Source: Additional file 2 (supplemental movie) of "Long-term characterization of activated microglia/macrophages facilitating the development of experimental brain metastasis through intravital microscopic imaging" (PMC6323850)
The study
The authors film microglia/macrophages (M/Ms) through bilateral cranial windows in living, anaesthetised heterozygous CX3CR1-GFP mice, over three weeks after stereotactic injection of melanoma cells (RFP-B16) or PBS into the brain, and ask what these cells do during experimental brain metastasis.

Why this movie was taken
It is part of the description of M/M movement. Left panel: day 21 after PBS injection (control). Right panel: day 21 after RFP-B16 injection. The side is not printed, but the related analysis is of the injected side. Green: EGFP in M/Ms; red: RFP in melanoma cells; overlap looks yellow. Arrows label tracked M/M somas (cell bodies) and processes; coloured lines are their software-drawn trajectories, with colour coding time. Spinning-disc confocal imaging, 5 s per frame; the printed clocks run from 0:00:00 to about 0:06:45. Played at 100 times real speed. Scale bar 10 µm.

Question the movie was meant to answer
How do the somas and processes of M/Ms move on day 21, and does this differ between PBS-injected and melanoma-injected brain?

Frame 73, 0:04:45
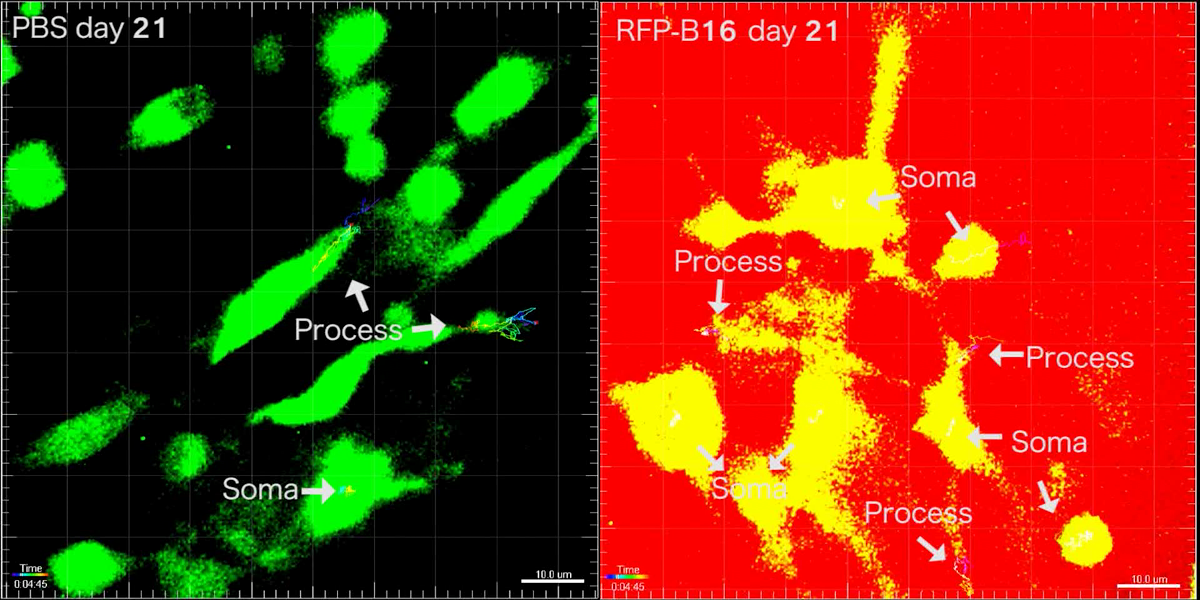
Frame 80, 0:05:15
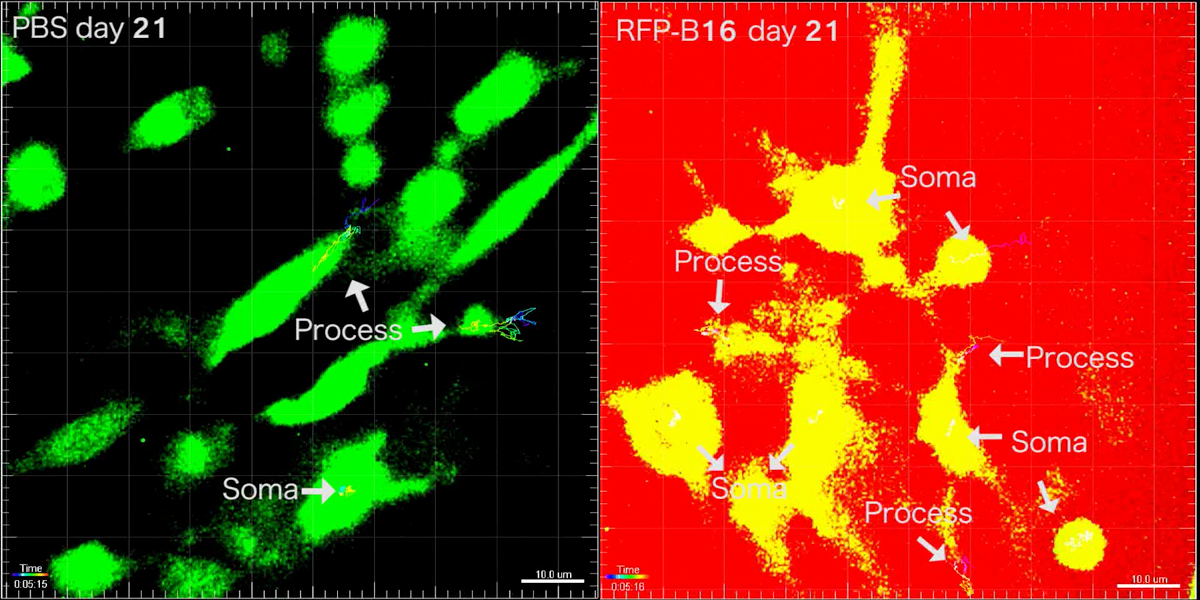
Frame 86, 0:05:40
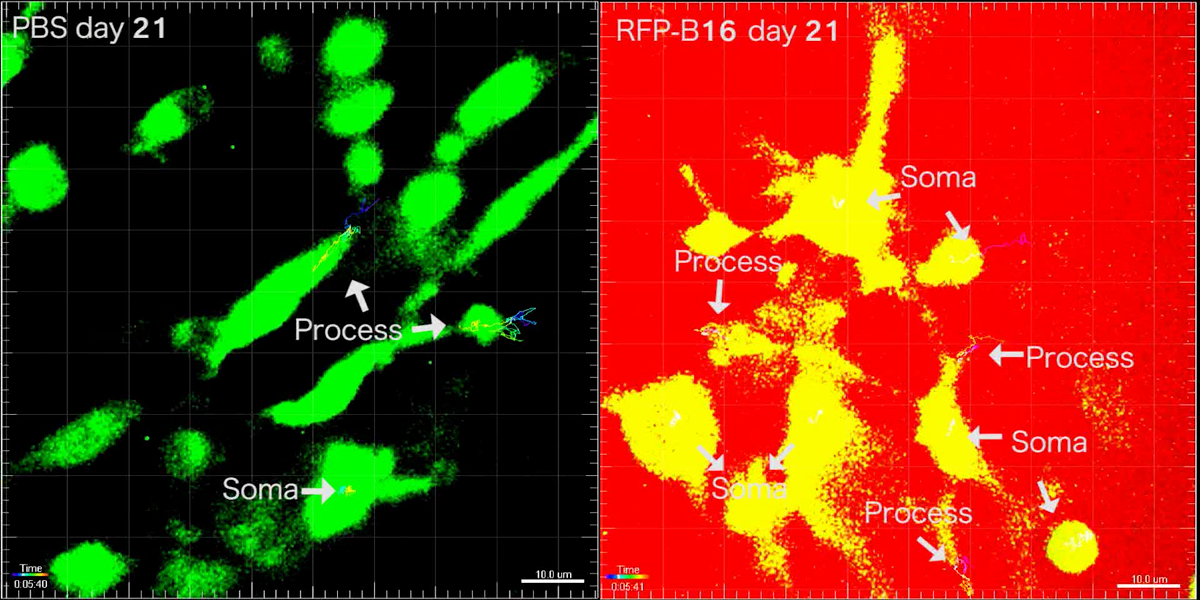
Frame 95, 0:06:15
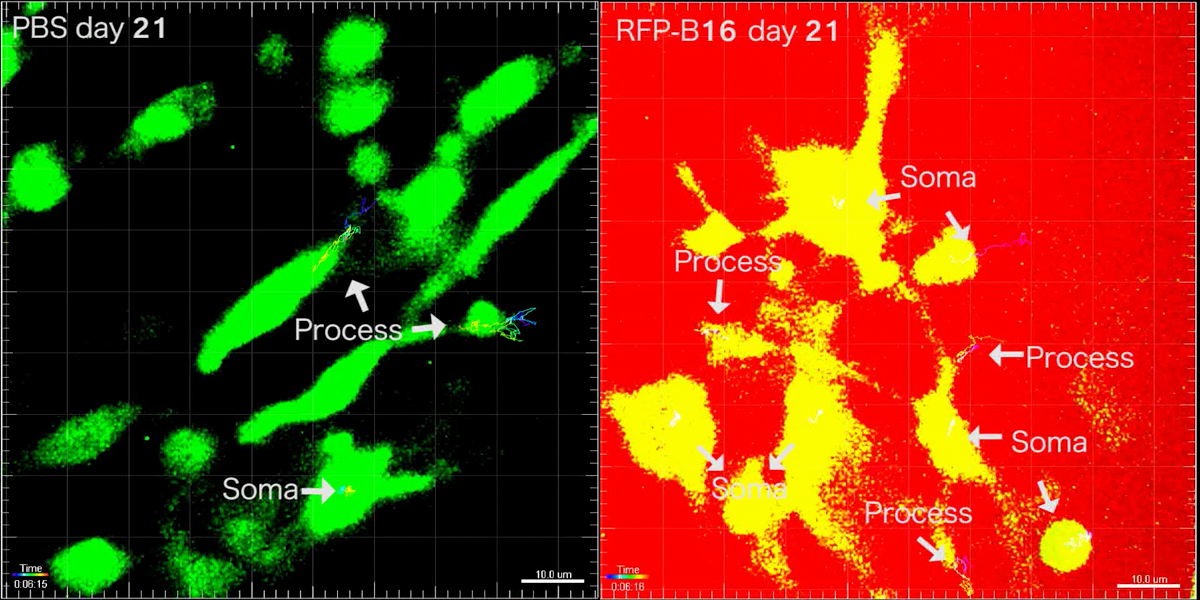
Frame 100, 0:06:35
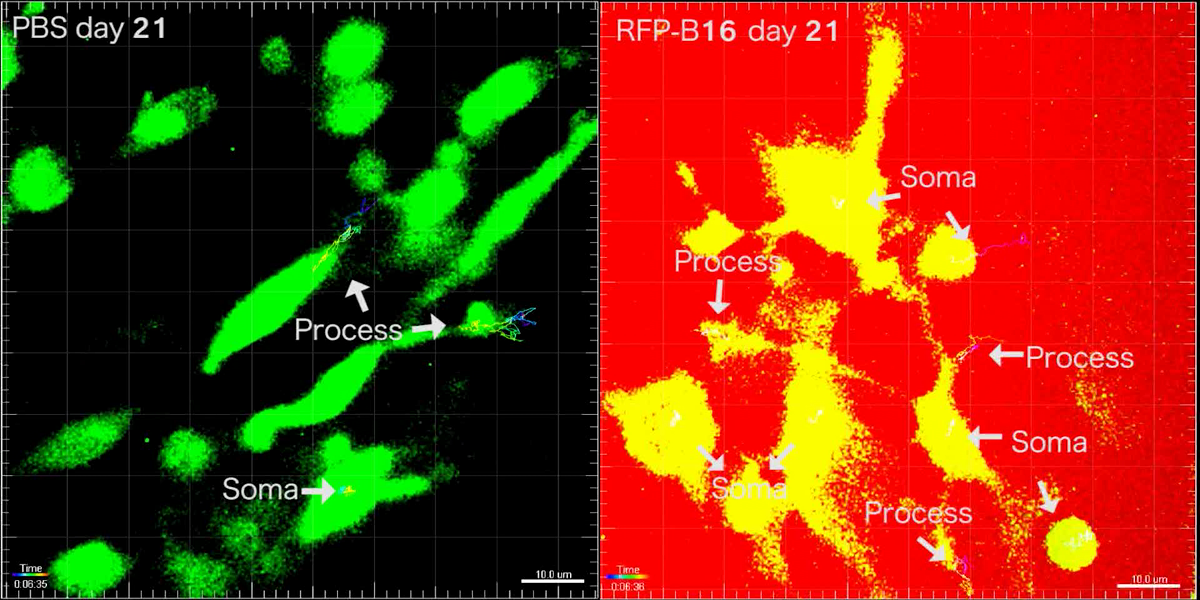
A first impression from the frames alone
A faint cloud becomes a bead, a hook, a ring with a dim centre, then merges with the cell tip: a cup-like closure. Seen: a diffuse EGFP cloud gathers beside the cell end (frames 73-82), condenses into a bead joined by haze (85-86), and forms a curved lobe around a dimmer centre (88). The dim centre then fills and one blunt tip remains (91-94). The whole sequence takes about 1.5-2 min. The notes call it a fork that merges, but the order (curved rim, dim centre, closure) resembles a macropinocytic or phagocytic cup closing. Established: microglia and macrophages form such cups with actin. A similar looped end with a dim middle appears on this cell's labelled process at about frames 29-36, so the behaviour may recur. Inference: it may be fluid or debris uptake in the control brain, a lamella folding back, or a deeper neighbour's process passing over. The saturated display and single visible plane prevent a choice.

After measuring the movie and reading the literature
Brain immune cell end twice closes a notch
In a control mouse brain, the same end of one microglia/macrophage closed a hook or notch around a small dim spot twice in under seven minutes, each closure taking about one to one and a half minutes, but the film cannot show whether anything was swallowed.

Uptake cannot be tested in this film: it shows one clipped plane, with no fluid dye, target or actin marker. What can be tested is the shape change, and that is real.

At the lower-left end of the central PBS cell, a faint EGFP haze leaves a clean edge, spreads about 7 um, gathers into a bead, and becomes a curved lobe around a dim spot at frames 88-89. The spot fills and one blunt tip remains. The clock gives about 85 s. The edge starts at this cell, moves out at about 13 um/min and returns at about 9 um/min. The dim spot is enclosed on all eight sides at 88-89.

On recheck I found a second closure at the same end. At frame 1 the end is an open fork; a faint web appears in its notch, an enclosed pale spot remains at frames 11-18, and it is gone by frame 20. Its contrast is weaker. The count is therefore two clear closures, one cell, one movie. The loop the first reader saw on the labelled process looks similar, but track lines cover it and it passed my rim test in only 1 of 14 frames, so I do not count it.

Several measurements weaken a strong reading. Enclosed dim spots occur elsewhere in this display (41 of 629 minima), including a long-lived pale zone in another cell. The areas of some other cells partly follow the first event (r up to 0.74), so a small focus change is possible. It would not explain a directional edge on one cell, and the changes elsewhere are small and of mixed sign.

I favour protrusions or flaps that fold or web together and merge back, without demonstrated uptake (0.6). That they are sheets is inference. Real uptake is 0.27: cups of CX3CR1-GFP microglia that extend and retract are documented in spinal cord slices, also in control cells, and cultured macrophage ruffles roll and fuse back. The same study shows that seemingly closed ruffles can collapse unsealed. A deeper process is 0.10.

The source paper plots tracks and speeds, and the passages and figures I examined do not mention this behaviour; its supplementary figure images could not be opened. What remains new is modest: two fast closures at one cell end in a living control brain. Unsaturated stacks with an extracellular dye would decide whether fluid or debris is taken in.

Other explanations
1. Productive phagocytic or macropinocytic cup, 0.27. For: enclosed dim spot about 1.7 um across, fills within about 10-15 s in event 1; two closures; cups of this kind are reported in CX3CR1-GFP microglia (PMC7250868). Against: no vesicle afterwards (saturation would hide one); no dye or target; ruffles that look closed can collapse without sealing (PMC8355319).
2. A process of a deeper or neighbouring cell passing over, 0.10. For: single plane; a dim haze lies to the left for much of the movie. Against: the event-1 edge starts at and returns to this cell while the haze stays put; the event-2 horns belong to the cell.
3. Focus or z shift, drift, clipping or repeated frames as the whole cause, 0.03. For: some other cells' areas co-vary (up to r=0.74); clipping exaggerates contrast. Against: those changes are small and of mixed sign, the reference edge blur does not peak with the event, drift <=2.1 px, and the moving edge is directional over many distinct frames.

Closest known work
Nearest, opened: PMC7250868, two-photon imaging of CX3CR1-GFP microglia in adult mouse spinal cord slices. Claw-like phagocytic cups extend and retract, 3.13 per 30 min in control cells (mean 5.6 min) and 15.0 in activated cells (8.5 min). Same: reporter, cup-like protrusions merging back, present in controls. Differs: slices, volumes about every minute, phagosomes followed. Left as new here: only that two closures of about 60-85 s occur at one cell end in the living, PBS-injected brain at 5 s sampling.
Opened passages: PMC8355319, cultured macrophages; ruffles curve, roll and fuse back to form macropinosomes, or look closed and collapse when PI3K is inhibited. Same geometry; differs in being 3D, in culture and with membrane/PI3K reporters.
Abstract only: PMC7948798 (peritoneal macrophage Fc-receptor cups, 2-3 min); PMC7262594 (lamellipodial phagocytosis in Drosophila).

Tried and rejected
Enclosed-dim-spot detector as a ring counter: non-specific, fires on gaps between processes, grid cells and a long-lived pale zone in the upper-left cell. Rim test on the labelled-process loop: first attempt locked onto outside background, second was positive above 40 in 1 of 14 frames with track lines in the way; that repeat is therefore not counted. A check gave no output; a check replaced it. Focus control: mixed, reported above. Supplementary figure view failed. Vesicle tracking after closure: impossible in the clipped display. Signal constancy during condensation (28-35 in the box) is clipped and only indicative. Event count in the melanoma panel: not attempted, because the red background and overlap are saturated.

